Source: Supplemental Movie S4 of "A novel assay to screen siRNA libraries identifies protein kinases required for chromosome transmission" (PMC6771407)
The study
The authors built an imaging assay in which human HT1080 cells carry a nonessential human artificial chromosome expressing short-lived GFP, so that loss of the chromosome can be read as loss of green signal. They used it to screen siRNAs, mainly against protein kinases, then examined division in selected knockdowns in HT1080 and in nontransformed retinal pigmented epithelial (RPE) cells.

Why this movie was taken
It belongs to the live-imaging follow-up of single-gene knockdowns. The file name gives TRIO, so these should be cells treated with siRNA against TRIO. It is a single greyscale panel in which nuclei are bright on a dark background, presumably a fluorescent DNA or chromatin label; the text available does not name the label. The cell line is not stated for this movie: RPE is likely, HT1080 is possible. No clock or scale bar is visible in the first and last frames, and the frame interval is not known. The file has 265 frames, about 180 of them distinct.

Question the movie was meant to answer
How do cells treated with TRIO siRNA go through mitosis, and what do their chromosomes and daughter nuclei look like during and after division?

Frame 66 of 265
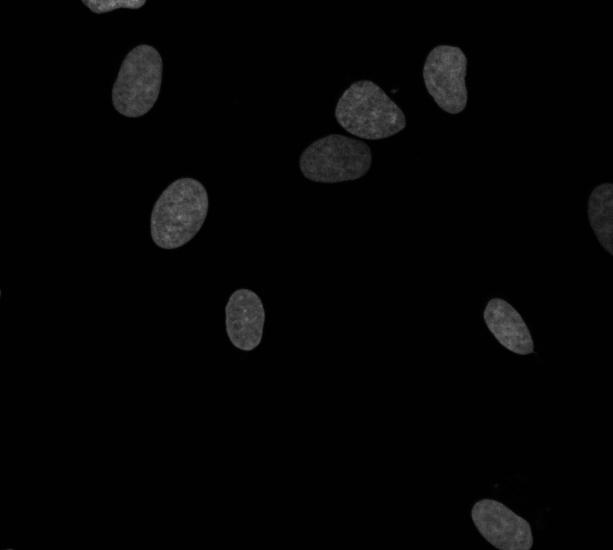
These are human cells, probably RPE, seen only through their chromatin, so the spindle, cell cortex and cytoplasm that do the work of division are present but unlabelled. Normally a cell replicates its DNA, condenses it into paired chromatids, attaches them to spindle microtubules and aligns them. It separates them once the spindle checkpoint is satisfied, then rebuilds one nucleus around each set while an actomyosin ring divides the cytoplasm. TRIO carries a kinase domain, but it is best known from other work as an exchange factor that activates Rac1, RhoG and RhoA (PMC12309612), and so shapes actin. Its depletion could therefore disturb division through the cortex or cytokinesis as well as through the chromosomes. Lagging chromatin, bridges, micronuclei or double nuclei would reveal such errors.

For now every visible cell is in interphase: nearly all the nuclei are smooth-edged ovals or shallow kidney shapes with finely grained, decondensed chromatin, and none shows condensed chromosomes. One nucleus, cut off by the edge of the field, is indented and brighter than its nearest neighbours, which could mean chromatin still loosening after a recent division. The smaller nuclei may be in G1 and the larger ones in S or G2, though cell spreading also changes nuclear area. Two nuclei nearly touch, which could mean neighbouring cells or one binucleate cell. A faint speck beside one of them may be a micronucleus or debris.

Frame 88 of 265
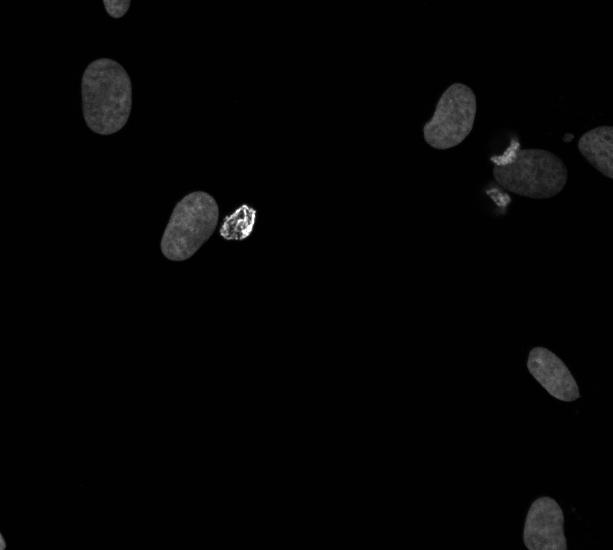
One cell passes through mitosis here. The brighter of the paired nuclei condenses into separate chromosomes, and within two or three frames of the nucleus losing its outline the spindle gathers them into a ragged plate. The plate persists for about ten frames, probably until the last kinetochores attach and the checkpoint releases. By now its sister chromatids have parted into two compact sets. They lie roughly along the line the plate once occupied, so the spindle or the whole rounded cell probably turned, also carrying chromatin out of focus. Anaphase onset was therefore hidden, and neither the sets' apparent inequality nor the lack of a visible bridge is conclusive.

The dim neighbour stayed in interphase, so these were probably separate cells rather than one binucleate cell, whose nuclei usually enter mitosis together.

Elsewhere, a small interphase nucleus jumps about two nuclear widths in a single step and arrives bent against a neighbour, its chromatin still finely grained. One step later it has shrunk and filled with bright threads. The cell probably lost its grip and retracted before its chromatin condensed. Prophase would explain the threads, but such retraction and compaction could also be early death; a plate or fragmentation would distinguish them.

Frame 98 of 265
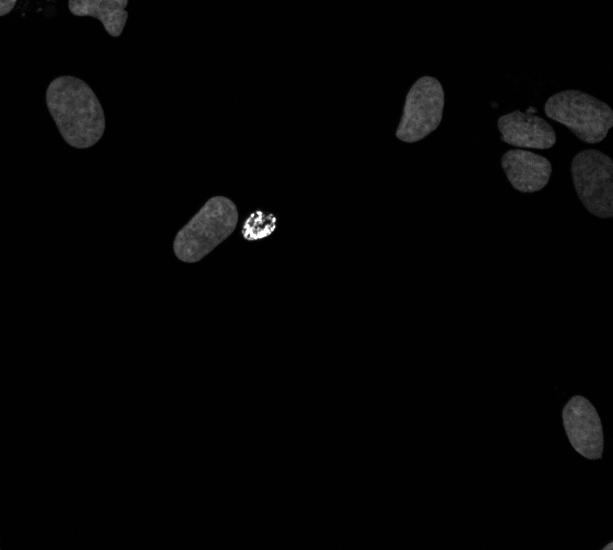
The divided cell rebuilds a nucleus around each chromosome set. The chromatin first curves into cups, probably around the spindle poles, with parts out of focus because the daughters are still rounded. Each set then swells into an oval as the chromatin loosens, probably aided by import through the new nuclear envelope. The two nuclei now look similar in size, so the earlier inequality was probably a matter of focus. No continuous bridge is visible, but a scrap of chromatin lies between the daughters for a step or two as they round up, then is hidden as the nuclei press together. It could be a bridge remnant or a lagging piece. The brighter speck near one daughter came in with a different interphase nucleus and is not evidence of missegregation here. A second, fainter speck appears beside the same daughter and may or may not belong to it. Cytokinesis remains unproven: the nuclei sit close together, and only the daughters moving apart would show that they are separate cells.

The compact nucleus instead shrinks further, by about a fifth, and its threads collapse into dense, bright clumps without forming a plate. That favours pyknosis, probably apoptotic, over prophase, in which nuclei usually do not shrink like this. It has not fragmented, and one cell cannot tie this to TRIO loss.

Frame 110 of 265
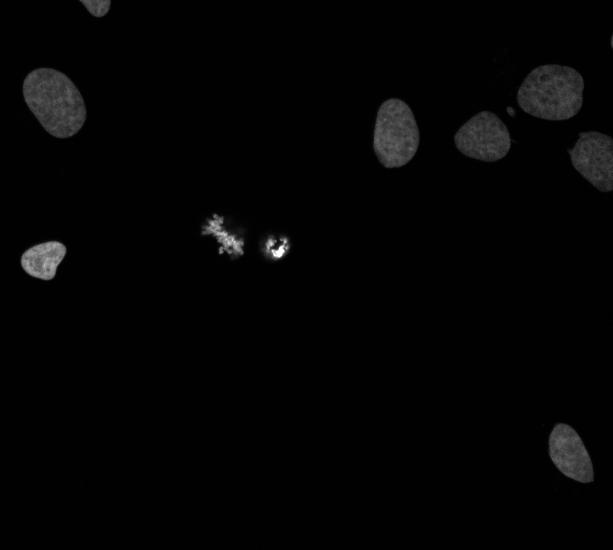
A second cell enters mitosis: the one beside the dying cell. Its nucleus rounds up and shows fine threads as chromatin condenses in prophase. A waist then pinches it while its outline is still smooth, and deepens as the threads thicken. Only after that do separate chromosomes spill out, so the nuclear envelope probably broke down after the waist had formed. They now form a ragged, edge-on plate. The waist may mark where the two centrosomes and their microtubules indented the nucleus from opposite sides, since the plate lies along much the same long axis. Chromosome arms still stick out, so this is late prometaphase, with no anaphase yet.

The first pair of daughters moves clearly apart, which supports completed cytokinesis. As they part, each nucleus shows a small point facing its sister, one of them briefly a fine filament. With the scrap of chromatin seen between them earlier, this makes remnants of a thin bridge plausible, but no continuous thread is visible and nuclear deformation during migration is possible. The fainter speck stays close to one daughter as they separate, so it may be a micronucleus in that cell.

The neighbouring dying nucleus shrinks to a few dense clumps, further supporting pyknosis.

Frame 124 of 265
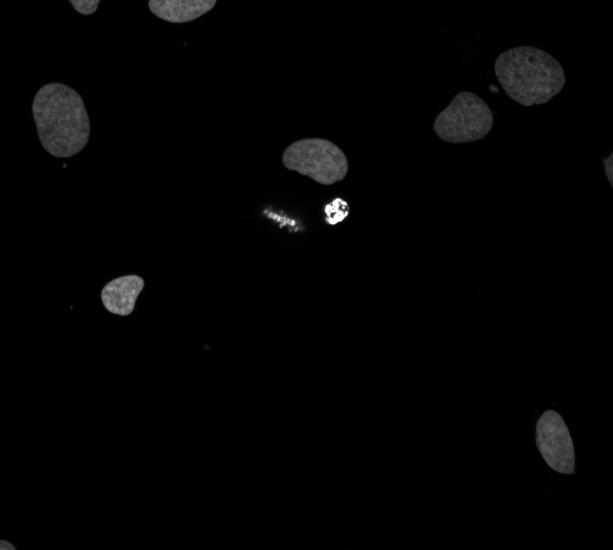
The second cell is still aligning its chromosomes, and its sister chromatids have not visibly separated. The ragged plate turns oblique, exposing projecting arms, then largely leaves focus for several frames and returns as a narrower, edge-on line. This fits progress to metaphase, with microtubules and motors balancing chromosomes at the equator. Small lumps of chromatin at one end run into the plate, so nothing clearly lies off it; a last attachment may still be keeping the checkpoint active. Part of the narrowing may be optical, and one such cell cannot show a TRIO-dependent delay.

The dying nucleus dims and returns with the plate as a compact ball of dense clumps, so the dimming was focus rather than DNA loss. My earlier reading of shrinkage to a few clumps was probably partly optical too. The two travel together, possibly because the dying cell adheres to its dividing neighbour.

The first daughters separate further until one is leaving the field. The other keeps its thin point for part of this interval, with no connecting chromatin thread visible. Neighbouring interphase cells still migrate, one nucleus bending as it nears the dying cell.

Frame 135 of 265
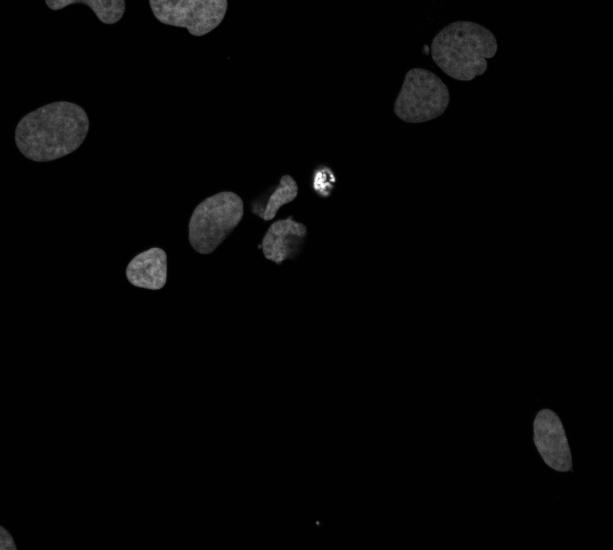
The second cell enters anaphase, but one piece of chromatin fails to separate cleanly. Once cohesin is cut, the spindle pulls the sisters into two parallel sets with arms trailing toward the midzone. As the sets compact and move apart, a thin, beaded chromatin bridge links them along one edge for about three frames. Sisters still entangled, incompletely replicated or fused, or a chromosome attached to both poles, could cause this; the plate gave no clear warning.

The sets then curl into cups opening toward the poles and decondense as nuclei re-form. The bridge parts into a stub on each set with a small bead between them, so it has broken, resolved or thinned beyond detection. A speck now beside one daughter may be that bead, a bridge remnant or an early micronucleus. This makes a bridge a likelier source of the first daughters' points, but two divisions without controls cannot implicate TRIO.

The neighbouring interphase cell slides past the daughters, while the dying nucleus stays compact.

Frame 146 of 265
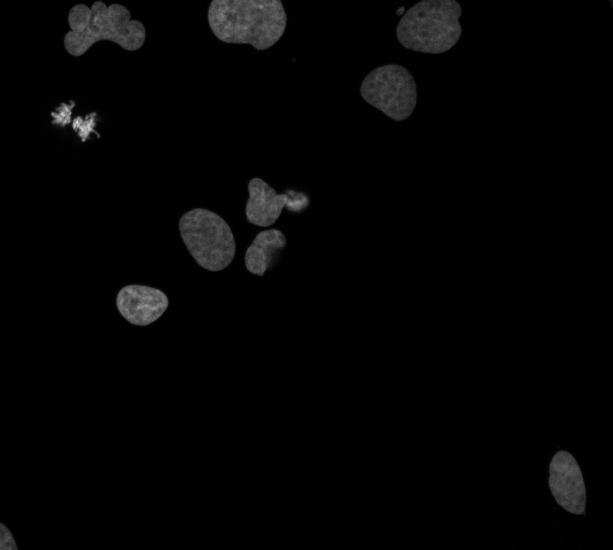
A third cell enters mitosis, and quickly. Its large nucleus stays finely grained for most of the interval, then develops a cleft and the dense threads of prophase. In the next step the outline is gone and the chromosomes form a broken ring around a dark centre, presumably filled by the young spindle. One step later they gather into two bright clusters with projecting arms. The clusters resemble anaphase, but they follow straight from the ring, so this is prometaphase: some chromosomes are caught in the section on either side of the spindle. Spindle microtubules, with dynein on the envelope, probably made the cleft and now push and capture chromosomes. A plate forming next would confirm this.

The latest daughters keep decondensing with no visible bridge. One keeps a short stub that then fades; the other sheds a speck near its tip. One daughter's nucleus is drawn into a taper toward the dying nucleus, which now touches it. Adhesion or engulfment of the corpse could do this; only a cell-boundary label would tell.

A migrating neighbour brings a multilobed nucleus almost fully into view. It is the brighter nucleus that was cut off by the field's edge at the start, and it has since dimmed to about its neighbours' level, as newly formed nuclei here do when their chromatin loosens. It therefore probably left mitosis shortly before, perhaps after a faulty division, though that division is unseen. Another nucleus still carries its small companion as it moves, favouring a micronucleus over debris.

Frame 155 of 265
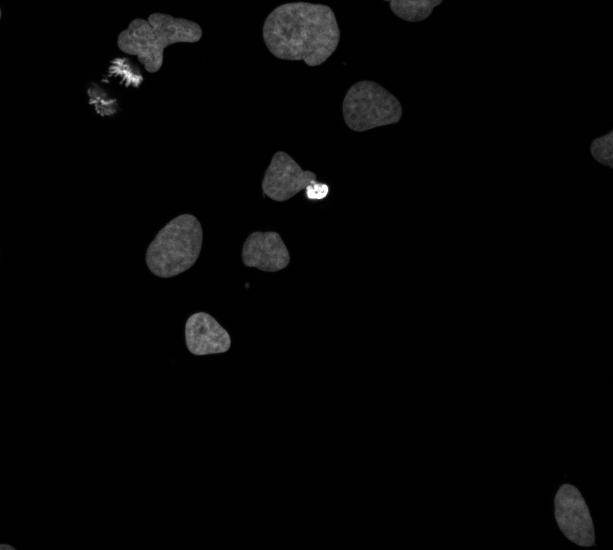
The third cell completes alignment and enters anaphase, confirming that its two clusters were prometaphase. They merge almost at once into a plate that holds for several steps with arms projecting, while the spindle presumably completes bipolar attachment. No obvious off-plate clumps remain. The sisters then part at right angles to the plate, abruptly, as expected when separase cleaves cohesin. Their arms trail between the poles, and one set is partly out of focus. A small chromatin fragment lies between them: possibly a lagging chromosome or a trailing arm. It will matter only if it is left out of the re-forming nuclei.

The second cell's daughters spread and smooth. A faint speck persists beside one, now detached from its nucleus, so a micronucleus or bridge remnant remains possible. The other's taper shortens to a knob against the dying nucleus, which dims, then becomes an intensely bright, lumpy ball. Focus explains some of this, but further condensation is likely.

The multilobed nucleus bends and elongates during migration but stays in one piece.

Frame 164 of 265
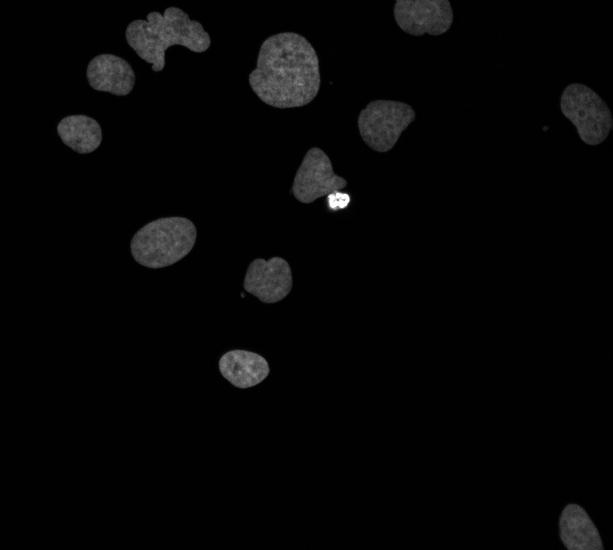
The third cell finishes mitosis and rebuilds two nuclei. Both chromosome sets nearly vanish just after anaphase, most likely because the rounded cell carries them out of focus. They return as cups, one deeply notched, probably where chromatin curved around the spindle pole. They then swell into ovals as the chromatin loosens inside new envelopes. The daughter nuclei are similar in size, have no visible bridge and move apart, which fits cytokinesis without proving it. A faint speck appears briefly beside one daughter while the nuclei are cupped. It could be the fragment seen in anaphase, left out of the nucleus, but it is not visible afterwards, so its fate is unresolved.

The second cell's daughter drifts down to its detached speck, which stays close by, favouring a micronucleus in the same cell. Its nucleus also acquires a lasting notch. Its sister moves with the dying nucleus still attached to its taper, supporting adhesion or engulfment. The multilobed nucleus deepens its lobes without splitting, probably under cytoskeletal force on a pliable nucleus.

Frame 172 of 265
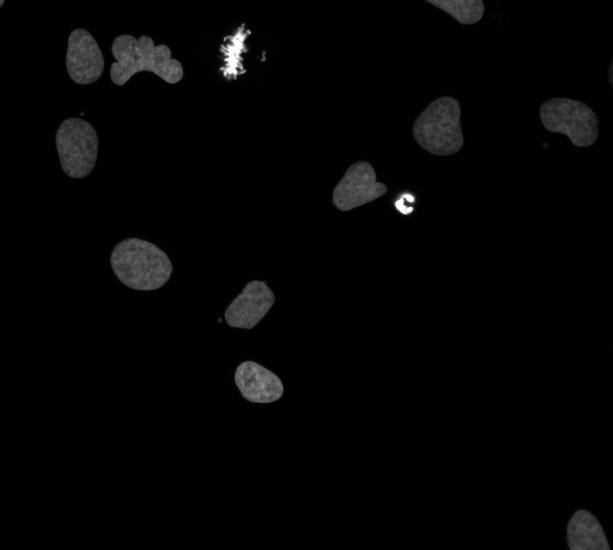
A fourth cell enters mitosis and forms a plate, but leaves some chromatin behind. Its large nucleus, probably in G2, coarsens into the condensed threads of prophase and becomes indented, then loses its outline as the envelope breaks down. The chromosomes scatter in prometaphase and soon gather into an edge-on plate with projecting arms. A small piece stays off to one side, toward a likely spindle pole, suggesting a chromosome or fragment not yet brought to the equator. A faint speck beside this nucleus beforehand could be a micronucleus whose DNA has now condensed, but I cannot link them. Anaphase has not begun.

The nuclei that are apparently the third cell's daughters keep enlarging, and a speck emerges beside one, strengthening the case that its anaphase fragment became a micronucleus.

The dying nucleus separates from its neighbour's knob and now forms a crescent of dense chromatin, consistent with apoptotic condensation. The knob persists without contact, which weakens my idea that direct attachment maintains it.

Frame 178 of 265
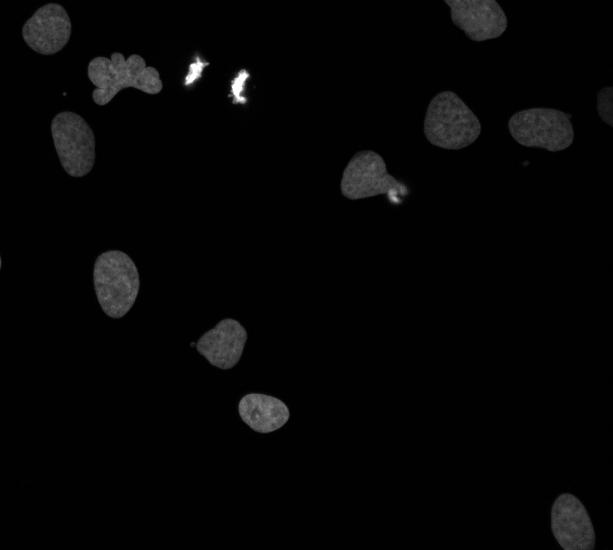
The fourth cell completes alignment and enters anaphase, but the fate of its off-plate piece is unsettled. The piece held about 2% of the labelled chromatin, roughly one chromosome's share, and most of it vanishes in one step, so it may have joined the equator or left focus. A much fainter speck stays on that side of the plate for about three more steps. The plate then holds for a few steps, as expected if the checkpoint waits for the last attachments. It broadens into a granular band, either by tilting or as sister separation begins, before splitting abruptly into two parallel sets. Spindle forces carry these apart while they compact, and one now curves around its likely pole. No bridge or lagging piece lies between them, but a faint dot lies beyond one set on its poleward side. The earlier misalignment may therefore have left a little chromatin out.

The dying nucleus again touches its neighbour's knob, which stretches into a longer taper. That revives adhesion or engulfment as the cause of the pulling, which I had weakened.

Three interphase nuclei keep specks nearby as they move, favouring micronuclei. One nucleus draws a corner toward its speck, possibly through a fine chromatin link, but none is visible.

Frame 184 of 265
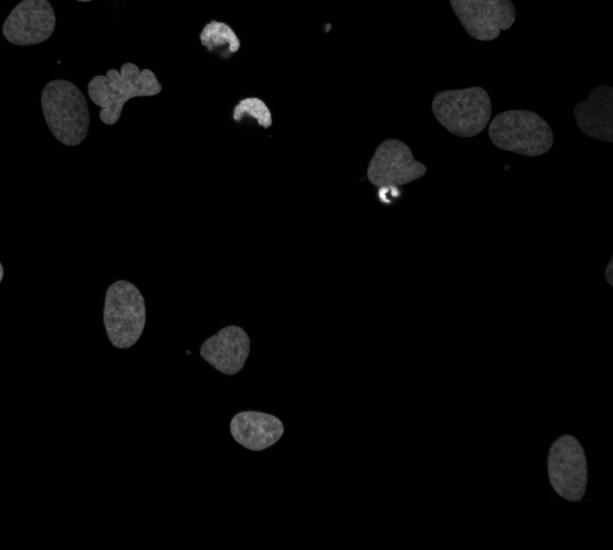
The fourth cell passes through telophase and starts rebuilding two nuclei. Its chromosome sets briefly fade, probably because the rounded cell carries them out of focus, then return as cups that soften in outline and dim as chromatin decondenses, presumably inside new envelopes. The nuclei first look close together, then draw well apart, consistent with cytokinesis. One hollow still faces away from the sister. The other swings round to face it, so that daughter nucleus has rotated, perhaps as its centrosome moves. No bridge or lasting piece lies between them. A very faint speck is now just detectable off the hollow of the daughter on the side where the off-plate piece lay, so segregation looks clean between the sets but not certainly complete.

The dying nucleus, a horseshoe of dense chromatin, moves from its neighbour's taper to the nucleus's underside. The taper shortens but persists as a blunt corner, so local pulling may have lengthened it without being needed to maintain it.

Elsewhere, a nucleus's drawn-out corner blunts as its speck moves away; this weakens my suggested chromatin link.

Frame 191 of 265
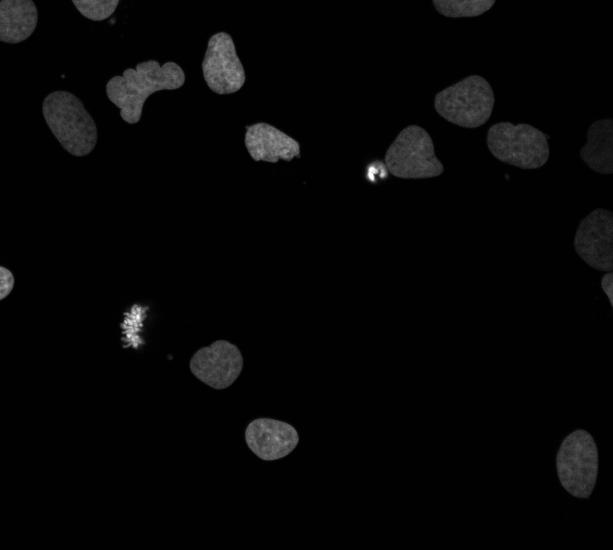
A fifth cell goes rapidly from prophase to a near-complete plate. Its grainy chromatin coarsens into condensed threads within a smooth nuclear outline. The outline then dents and is lost, and the chromosomes form an open ring around a dark centre. In other dividing cells chromosomes take up such a prometaphase rosette while their kinetochores hold the sides of spindle microtubules (PMC5832872), so the hole is probably occupied by the early spindle. The ring closes into an edge-on plate with projecting arms and no obvious stray chromosome. Anaphase has not begun.

The fourth cell's daughters fill their polar hollows as their nuclei expand and decondense. One becomes a smooth oval, but the other keeps a scalloped border where its hollow was, perhaps because chromatin there was enclosed unevenly. The very faint speck persists near this nucleus; it could be a tiny micronucleus, perhaps from the off-plate piece, or debris.

The dying nucleus now lies opposite its neighbour's blunt corner, so continued direct pulling cannot easily explain that corner.

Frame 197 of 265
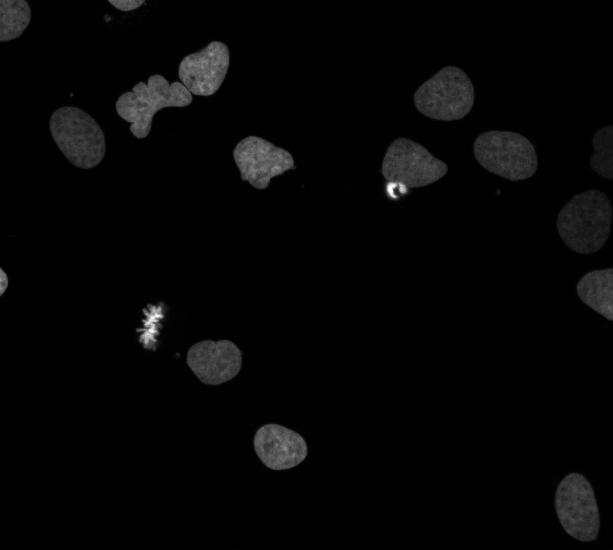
The fifth cell holds its chromosomes at the equator without separating sister chromatids. Its plate swings obliquely and back and becomes somewhat narrower, probably as the spindle or rounded cell rotates and microtubules refine alignment. Arms still project, but no obvious chromosome lies off the plate. The checkpoint may therefore be awaiting a last attachment or final bipolar tension; this pause is too short to call a TRIO-dependent arrest.

The fourth cell's irregular daughter keeps expanding as its G1 nucleus forms. Its scallops merge into one broad lobe, suggesting that import-driven swelling smooths the envelope unevenly. A tiny corner point and the separate faint speck persist, so slight missegregation remains possible. The brighter neighbouring nucleus, probably its sister, comes to touch the multilobed nucleus, but the outlines stay distinct, so nothing shows fusion.

The dying nucleus moves beneath its neighbour, dims and returns as a bright horseshoe; focus explains this better than DNA loss and recovery.

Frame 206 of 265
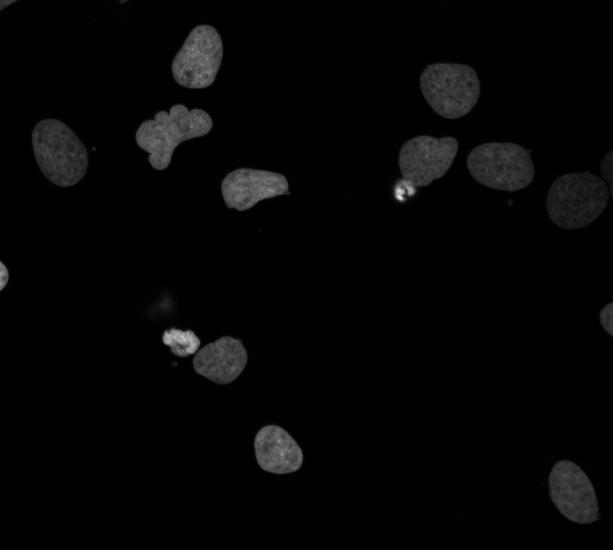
The fifth cell enters anaphase, but some chromatin lags. Its plate holds a little longer with arms projecting, then the sister sets separate abruptly, roughly across the plate, as expected when separase cleaves cohesin. A small clump remains between them, nearer one set and joined to it by thin strands a step later. It could be a lagging chromosome, perhaps attached to both poles, or a fragment, although a long trailing arm is not excluded. The plate gave no clear warning, and merotelic attachments can escape the spindle checkpoint.

One set, the one nearer the clump, curves into a horseshoe, then rounds and softens as telophase begins. Its sister blurs almost from view, probably out of focus in the still-rounded cell, so equality cannot be judged. The clump is no longer visible. The speck beside the adjacent nucleus predates anaphase and cannot be that clump.

The fourth cell's irregular daughter loses most of its lobing as it elongates, but keeps its corner point. Its probable sister separates from the multilobed nucleus, so their contact was not fusion.

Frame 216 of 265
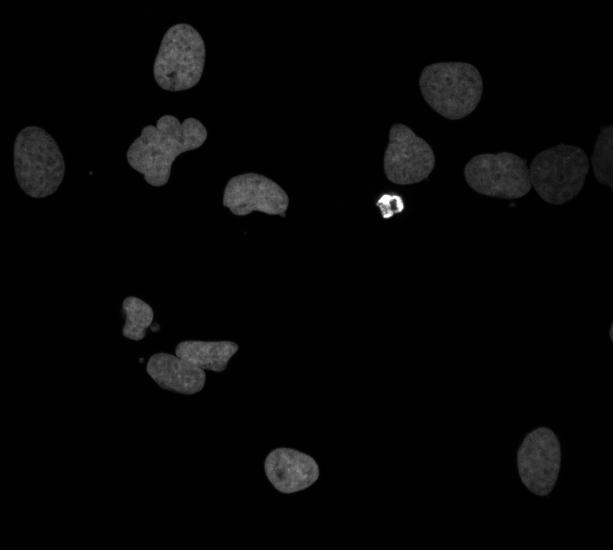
The fifth cell rebuilds two nuclei but apparently leaves some chromatin outside them. The in-focus set loses its ragged edge within one step, then dims, expands and becomes an angular oval as chromatin decondenses, presumably inside a new envelope. Its sister returns to focus more slowly, probably as that daughter flattens, and keeps a hollow facing away from the midzone, where its spindle pole likely lay. Between the two, a faint blurred body appears and then sharpens into a small round one beside the hollowed daughter, on the side facing its sister. This is probably a micronucleus formed from the anaphase clump, making a true laggard likelier than a trailing arm. The clump was not tracked continuously, however, and was last seen joined to the other set. The older speck remains separate. This daughter's smaller area may reflect incomplete spreading rather than DNA loss.

The daughters move apart, consistent with cytokinesis. One overlaps a migrating interphase nucleus, but their outlines remain distinct.

The dying nucleus detaches as an intensely bright ring of dense clumps. Its neighbour's knob persists on the far side, so contact is not needed to maintain it.

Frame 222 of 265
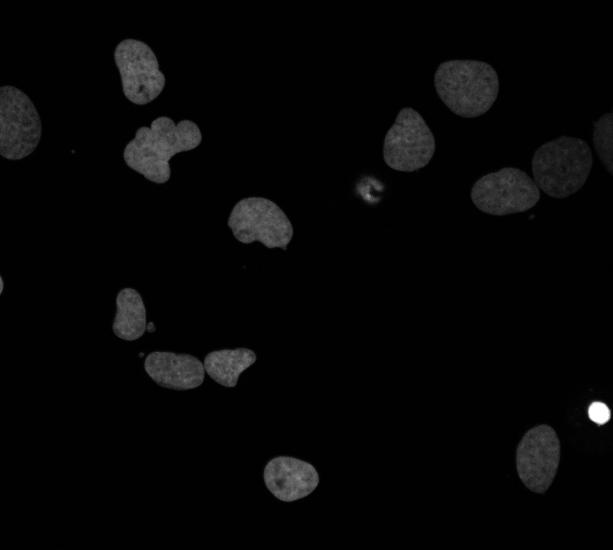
The fifth cell's daughters continue into G1 as two nuclei, and the chromatin left outside them is not reincorporated. The hollowed nucleus expands into a smooth bean, its polar notch largely filling within a few steps, probably through import-driven growth. Its small round companion stays alongside throughout, strengthening the micronucleus reading. Its sister slides off the neighbouring interphase nucleus, confirming overlap rather than fusion, but stays angular.

Other interphase nuclei remain pliable. The fourth cell's smoother daughter, above the multilobed nucleus, elongates and gains a side bulge that lasts several steps, probably as migration forces press on its envelope. The dying cell's former neighbour loses its distinct knob, which merges into a broad taper while nothing touches it, so the deformation can relax slowly.

The dying nucleus moves away and dims, probably by leaving focus. A second compact, intensely bright ball enters from outside the field. Its round, compact outline suggests pyknosis rather than chromosomes in mitosis, although its signal saturates and would hide internal texture. Its origin is unseen, so it cannot be tied to a faulty division.

